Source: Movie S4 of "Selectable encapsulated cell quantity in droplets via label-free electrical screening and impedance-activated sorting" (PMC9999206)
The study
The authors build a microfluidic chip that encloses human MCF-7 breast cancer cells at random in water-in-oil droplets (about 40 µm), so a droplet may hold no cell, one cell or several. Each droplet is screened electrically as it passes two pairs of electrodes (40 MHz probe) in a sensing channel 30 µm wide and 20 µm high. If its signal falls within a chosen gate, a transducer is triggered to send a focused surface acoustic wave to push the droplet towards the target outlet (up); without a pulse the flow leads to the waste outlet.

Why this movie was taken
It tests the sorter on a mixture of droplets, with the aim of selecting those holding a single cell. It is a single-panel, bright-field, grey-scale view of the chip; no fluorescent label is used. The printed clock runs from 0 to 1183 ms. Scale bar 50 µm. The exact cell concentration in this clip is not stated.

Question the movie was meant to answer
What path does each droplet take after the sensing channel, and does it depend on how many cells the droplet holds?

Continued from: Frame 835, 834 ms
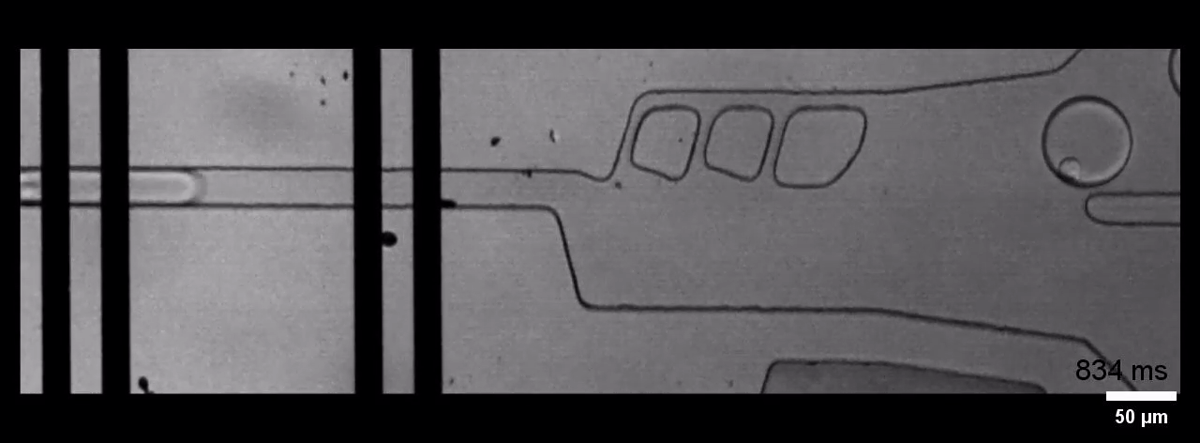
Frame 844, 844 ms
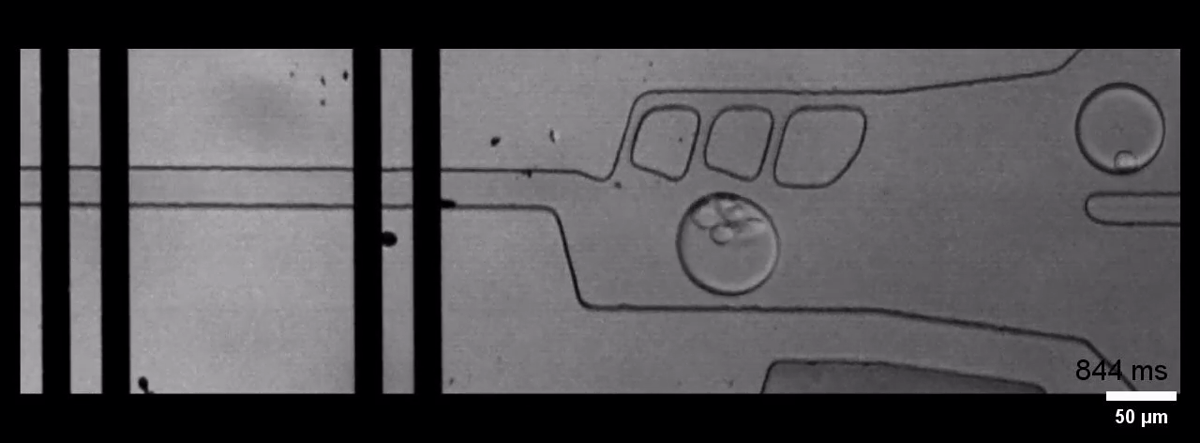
The sorter now meets its strongest test of counting: a droplet with at least three, probably four, refractile MCF-7 cells. The refractile detail left unresolved at 834 ms was therefore probably cells, since they ride at the plug's rear through the sensing channel. The droplet races along the channel at roughly 65 µm per ms, slows to about 20 µm per ms in the wide chamber, and rounds up within about 2 ms of its front entering, driven by interfacial tension.

The cells stay grouped, moving from the rear to the upper rear and top as the contents turn. MCF-7 cells are known to adhere through E-cadherin, so they may have been loaded as a clump rather than by independent random arrivals. More cell volume should shift the impedance beyond a single-cell gate. The droplet rides low and undeflected, but it has not reached the place where the push began, so its branch is undecided.

The selected single-cell droplet rises clear of the divider toward the target branch, its cell sliding forward along the underside.

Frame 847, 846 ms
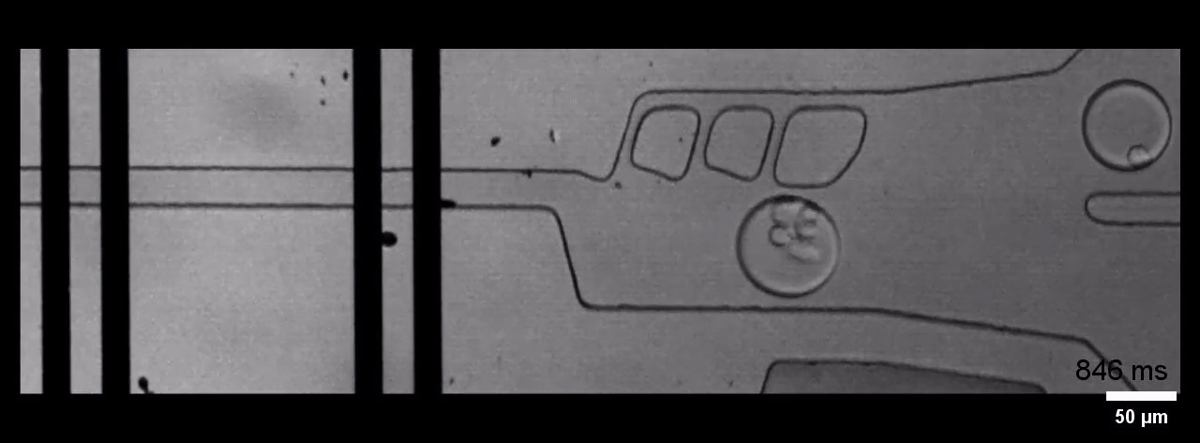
The sorter still lets the multi-cell droplet ride the default oil flow: it advances about 45 µm in 2 ms, stays round and shows almost no sideways shift. It is beneath the last post, short of where the second single-cell droplet stalled, so its branch remains undecided.

The MCF-7 cells turn together by roughly 50° within the droplet, from the upper rear and top toward the front, while the spacing between the traceable cells barely changes. Free cells in a circulating droplet would probably shear past one another, so this supports an adherent clump, although 2 ms is too short to exclude loose cells carried in step. As the group turns it shows at least four cell-like bodies, with a possible fifth at the upper front that could have been hidden by the rim, so multiple occupancy is secure.

The selected single-cell droplet continues slowly up the target branch, its cell still sliding forward along the underside.

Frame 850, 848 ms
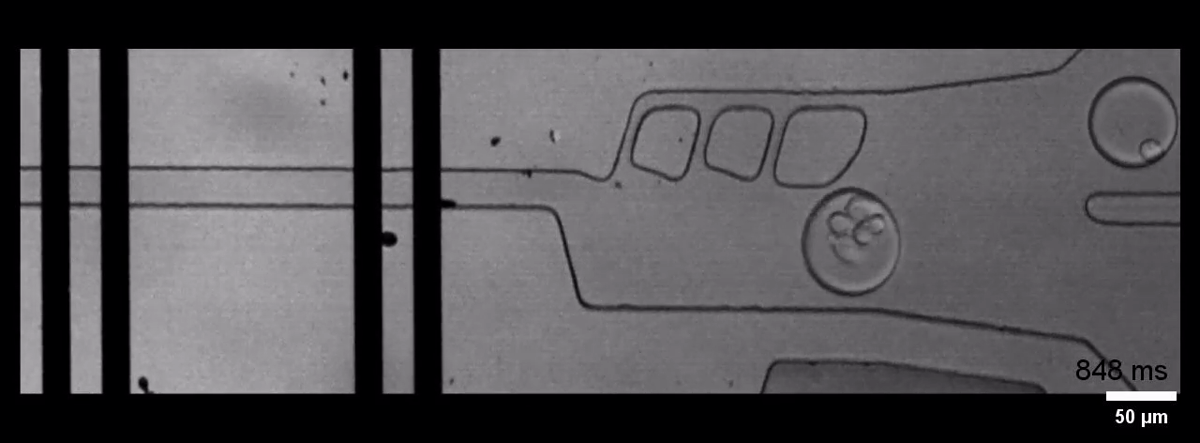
The sorter has not clearly acted on the multi-cell droplet: the oil still carries it about 45 µm in 2 ms, at the same speed as before. The droplet is now about 1.1 times taller than wide and has risen some 3 µm near the end of the last post. The second single-cell droplet looked much like this just before its push, but local flow around the post could also cause it. Without slowing, an acoustic push cannot be claimed, and the branch remains undecided.

The MCF-7 cells turn together by another 45° or so, in the same sense, largely keeping their arrangement. The group's centre barely shifts within the droplet, so it spins as a unit, strengthening the case for an adherent clump. The possible fifth body now shows a distinct rim, so five cells are likely rather than four, although two touching bodies could be lobes of one cell.

The selected single-cell droplet continues up the target branch, its cell now at the lower front.

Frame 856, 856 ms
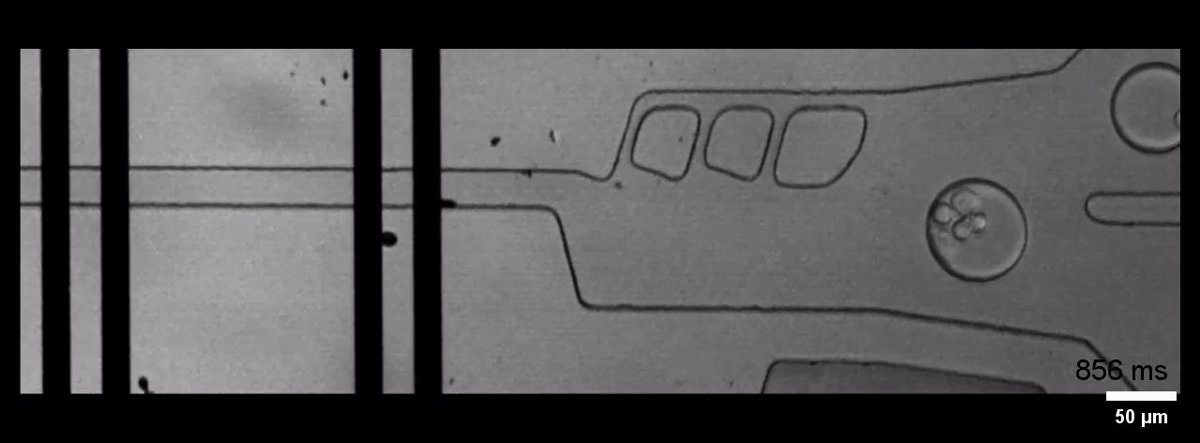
The sorter now appears to reject the multi-cell droplet: it passes the place where the second single-cell droplet stalled and reversed, yet keeps moving downstream. It slows smoothly from about 16 to 9 µm per ms as the chamber widens. It rises only about 8 µm, almost all by 852 ms, while relaxing from 1.1 times taller than wide to nearly round. The stretch seen at 848 ms therefore probably came from flow around the post, though a weak acoustic effect cannot be excluded. Its centre lies just below the divider's lower side, so waste is likely, but its exit is still ahead.

The MCF-7 cells stop spinning and drift together about 16 µm toward the droplet's rear, keeping their arrangement, again as an adherent clump would. Inertia would carry them forward as the droplet slows, so changing internal circulation, perhaps with wall drag, is more likely. The faint fifth body fades near the rear rim, leaving the exact count uncertain.

The selected single-cell droplet continues leaving through the upper branch.

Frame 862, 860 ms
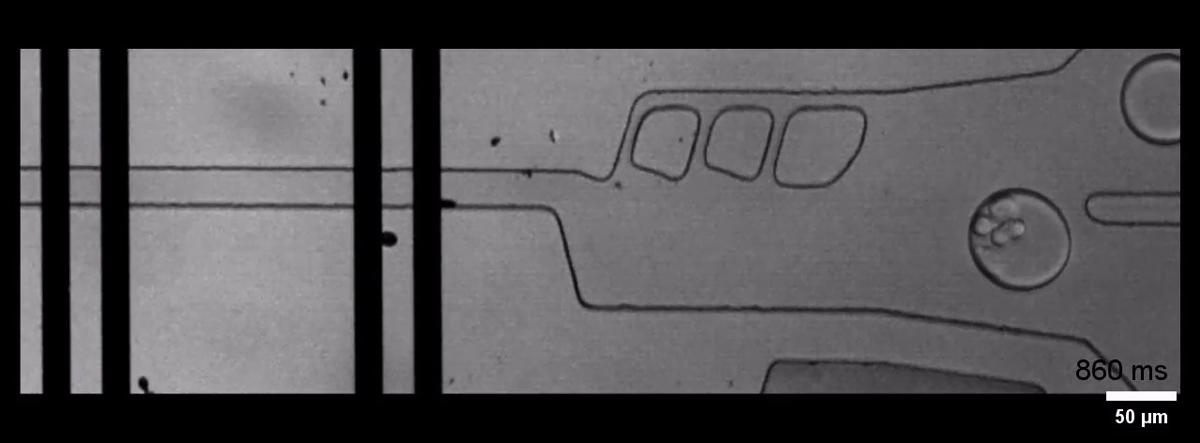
The oil now turns the multi-cell droplet toward waste, strengthening the reading that the sorter has rejected it. The droplet advances about 30 µm in 4 ms, slowing only slightly, and sinks about 7 µm, faster in the second half. It stays round and its front is some 10 µm short of the divider, so the descent probably comes from streamlines parting ahead of the fork rather than contact. A late upward push looks unlikely, because nothing stalls, stretches or lifts it. Its centre is now about 10 µm below the divider's lower side, though its exit is still ahead.

The four clear MCF-7 cells stay at the upper rear, shifting by only about 3 µm or less against the droplet. Circulation there has probably weakened, with the rim limiting further drift. Their nearly fixed arrangement still fits a clump, but this quiet interval tests adhesion weakly, and a fifth cell remains unresolved.

The selected droplet moves slowly on up the target branch, its cell now out of view.

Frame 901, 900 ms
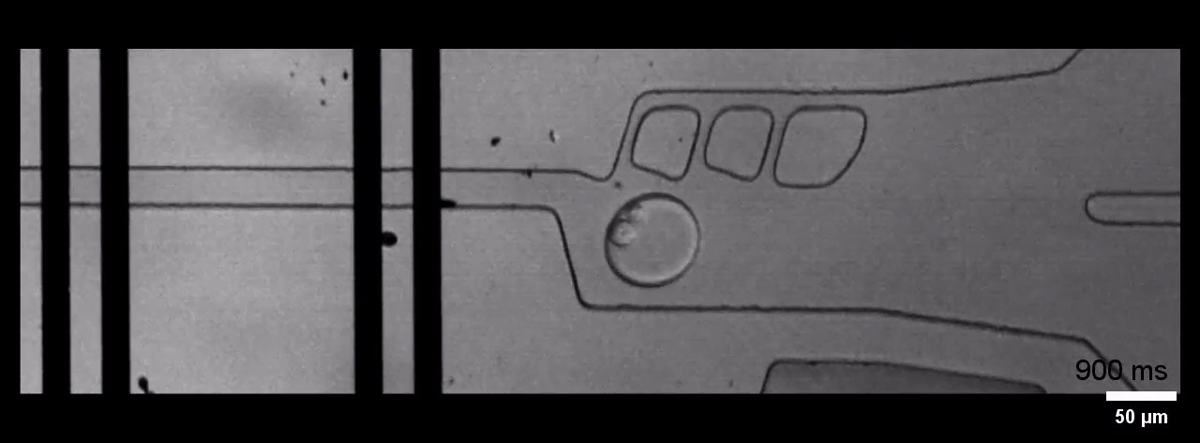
The sorter completes its rejection of the multi-cell droplet: by 868 ms it lies beneath the divider, and at 874 ms it is leaving through the waste branch, with no late upward push. With at least four clear MCF-7 cells, this is the strongest evidence here that the gate responds to cell number, not just presence, although this droplet is also about a tenth wider than the selected ones, so its extra medium may add to the signal difference. The main group shifts from upper rear to rear, still close together. The diffuse fifth body leaves the lower rear at 862 ms, slides along the underside and reaches the lower front by 868 ms, now with a cell-like outline. Five cells are therefore likely, and the fifth moves independently, so the clump idea applies only to the main group.

The selected single-cell droplet leaves through the target branch by 880 ms.

After a short gap, another plug is screened at 894 ms with refractile material in its rear half. By 900 ms it has rounded in the wide chamber, the material now at its upper rear as two adjoining bodies: probably two cells, or one cell with a bleb or debris. It is still low and short of the push site, so its branch is undecided.

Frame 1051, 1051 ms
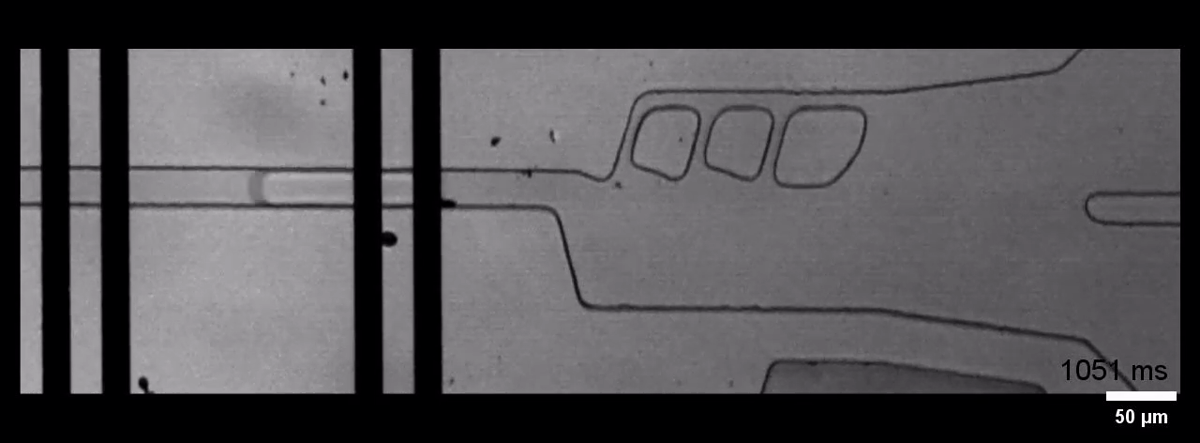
The sorter keeps rejecting droplets, and the pair-bearing one follows the oil to waste. It passes the push site at about 910 ms without stalling, lies beneath the divider by 924 ms and leaves through the waste branch at 926–934 ms. Its two adjoining refractile bodies have separate outlines, one about 19 µm and the other about 12 µm across, and tumble together over the top to the front, back through the interior to the rear and on to the underside. The smaller is within the range of cells seen in the multi-cell droplet, so two attached MCF-7 cells are likelier than one cell with a large bleb. With the two-cell droplet near 50 ms and the multi-cell one, this makes three droplets probably rejected for holding more than one cell.

Another droplet holds only a speck of roughly 5 µm, well below MCF-7 size, probably debris or a cell fragment that displaces too little medium to reach the gate. It is past the push site at 976 ms, not deflected, and leaves through the waste branch by about 996 ms.

The chamber then holds no droplet in the views at 1001 and 1025 ms. At 1051 ms a new plug is being screened, its rear between the electrode pairs. No cell shows in the exposed part, but the electrodes hide some of it, so occupancy is unresolved.

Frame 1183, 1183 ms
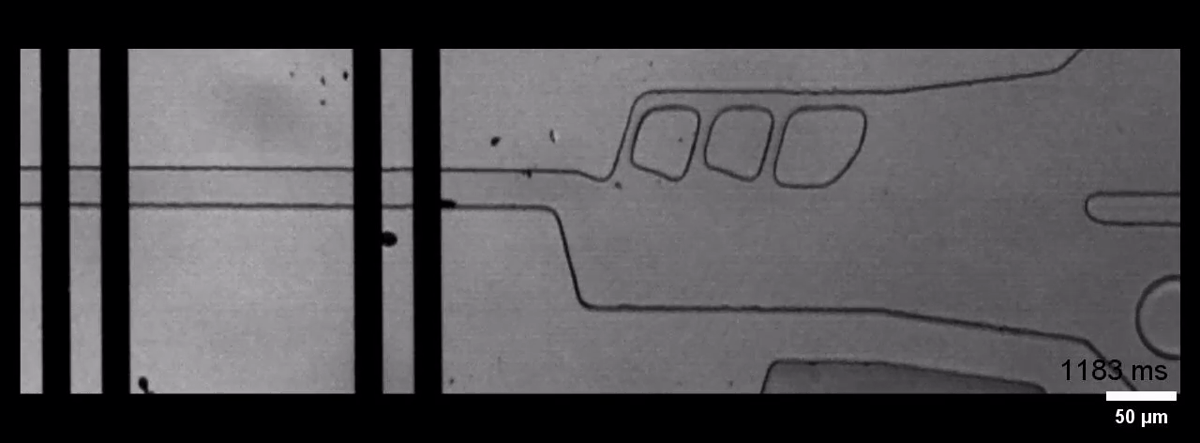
The sorter ends the movie in its default state, passing two droplets with no visible MCF-7 cell. The first is the plug screened at 1051 ms, which settles that open question: at 1073 ms it is round, past the push site and below the divider's level, and it leaves through the waste branch by about 1090 ms. After a gap, another empty droplet rides low at 1161 ms and is leaving through the waste branch at 1183 ms. The first is about a tenth wider, yet neither is deflected, so this difference in medium volume apparently did not mimic a cell.

Across the movie, 19 droplets pass. All four upward selections held one apparent cell, whereas the ten empty droplets, the three with several cells, the one with a speck and the one with a faint body all left by the waste branch. Each selected droplet stalled and backed up just past the last post for about 10 ms, and no rejected droplet did. This supports gating on cell number rather than presence alone, with the faint-bodied droplet near 700 ms a possible miss. The sample is small, and neither impedance nor viability is shown.

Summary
MCF-7 cells travel in water-in-oil droplets that random loading leaves empty, singly occupied or multiply occupied. Each droplet is squeezed past the electrodes, where cell material should change its impedance, then rounds up in the wide chamber. Without a pulse, oil carries it to waste, as happened to the empty and two-cell droplets seen up to 150 ms. Four single-cell droplets instead stalled just past the last post at about 182–190, 470–478, 748–756 and 792–800 ms. Each stretched to about 1.2 times taller than wide and climbed while backing several micrometres upstream, then rounded and went on to the target branch. The pushes each lasted about 10 ms and began before the droplet touched the post, which implies a sustained but brief force, probably acoustic. A droplet with at least four, probably five, cells passed the same place without stalling and left through the waste branch by about 878 ms; a probable two-cell droplet followed by about 934 ms. Empty droplets continued on the default path to 1183 ms.

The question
After screening, droplets either keep the low default path to waste or are pushed up to the target branch, and their path matches cell number. Nineteen droplets pass. All four deflected droplets held one apparent cell (176–250, 470–540, 742–824 and 784–880 ms). None of the ten empty droplets rose, nor did the three with several cells (50–86, 844–878 and 900–934 ms), nor one holding a speck. All were followed to the waste branch, except that the last empty one is still leaving as the movie ends. The best comparison is 800 ms, a single-cell droplet being pushed, against 848–874 ms, a multi-cell droplet passing on to waste. In a companion movie where every droplet was targeted, an empty droplet was also driven back upstream and upward, so a droplet needs no cell to be moved; the low paths here more likely reflect the gate. The answer is clear for the droplets seen but partial for sorter accuracy: numbers are small, the faint-bodied droplet at 676–712 ms may be a miss, the multi-cell droplet is also about a tenth wider than the selected ones, and no impedance trace is shown.

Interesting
1. Four cells turned together at 844–848 ms, keeping their spacing, while a fifth body slid away along the underside at 862–868 ms. At the observed mean of about 0.7 cells per droplet, random loading would put five cells into any of 19 droplets only about 1% of the time, so adhesion could make occupancy clumped rather than Poisson. Moderately sure, as the sample is small. Test: count cells per droplet with and without calcium chelation or E-cadherin blockade, and compare with Poisson.

2. Cells circulated within droplets and reversed direction both around pushes (182–202, 792–808 ms) and in unpushed droplets (50–80, 906–926 ms). Changing oil shear therefore seems enough to drive the reversals, with any acoustic streaming added on top, and it could expose every cell to brief mechanical stress. The motion is clear; any effect on cells is a guess. Test: track beads inside pulsed and unpulsed droplets, then compare viability, calcium signals and growth.

3. A duller body went undeflected at 676–712 ms, whereas a refractile cell with an irregular fringe was selected at 742–824 ms. The gate may depend on membrane or cytoplasmic condition as well as number. Low confidence: focus, debris or size could explain both. Test: record impedance alongside viability and annexin V staining.

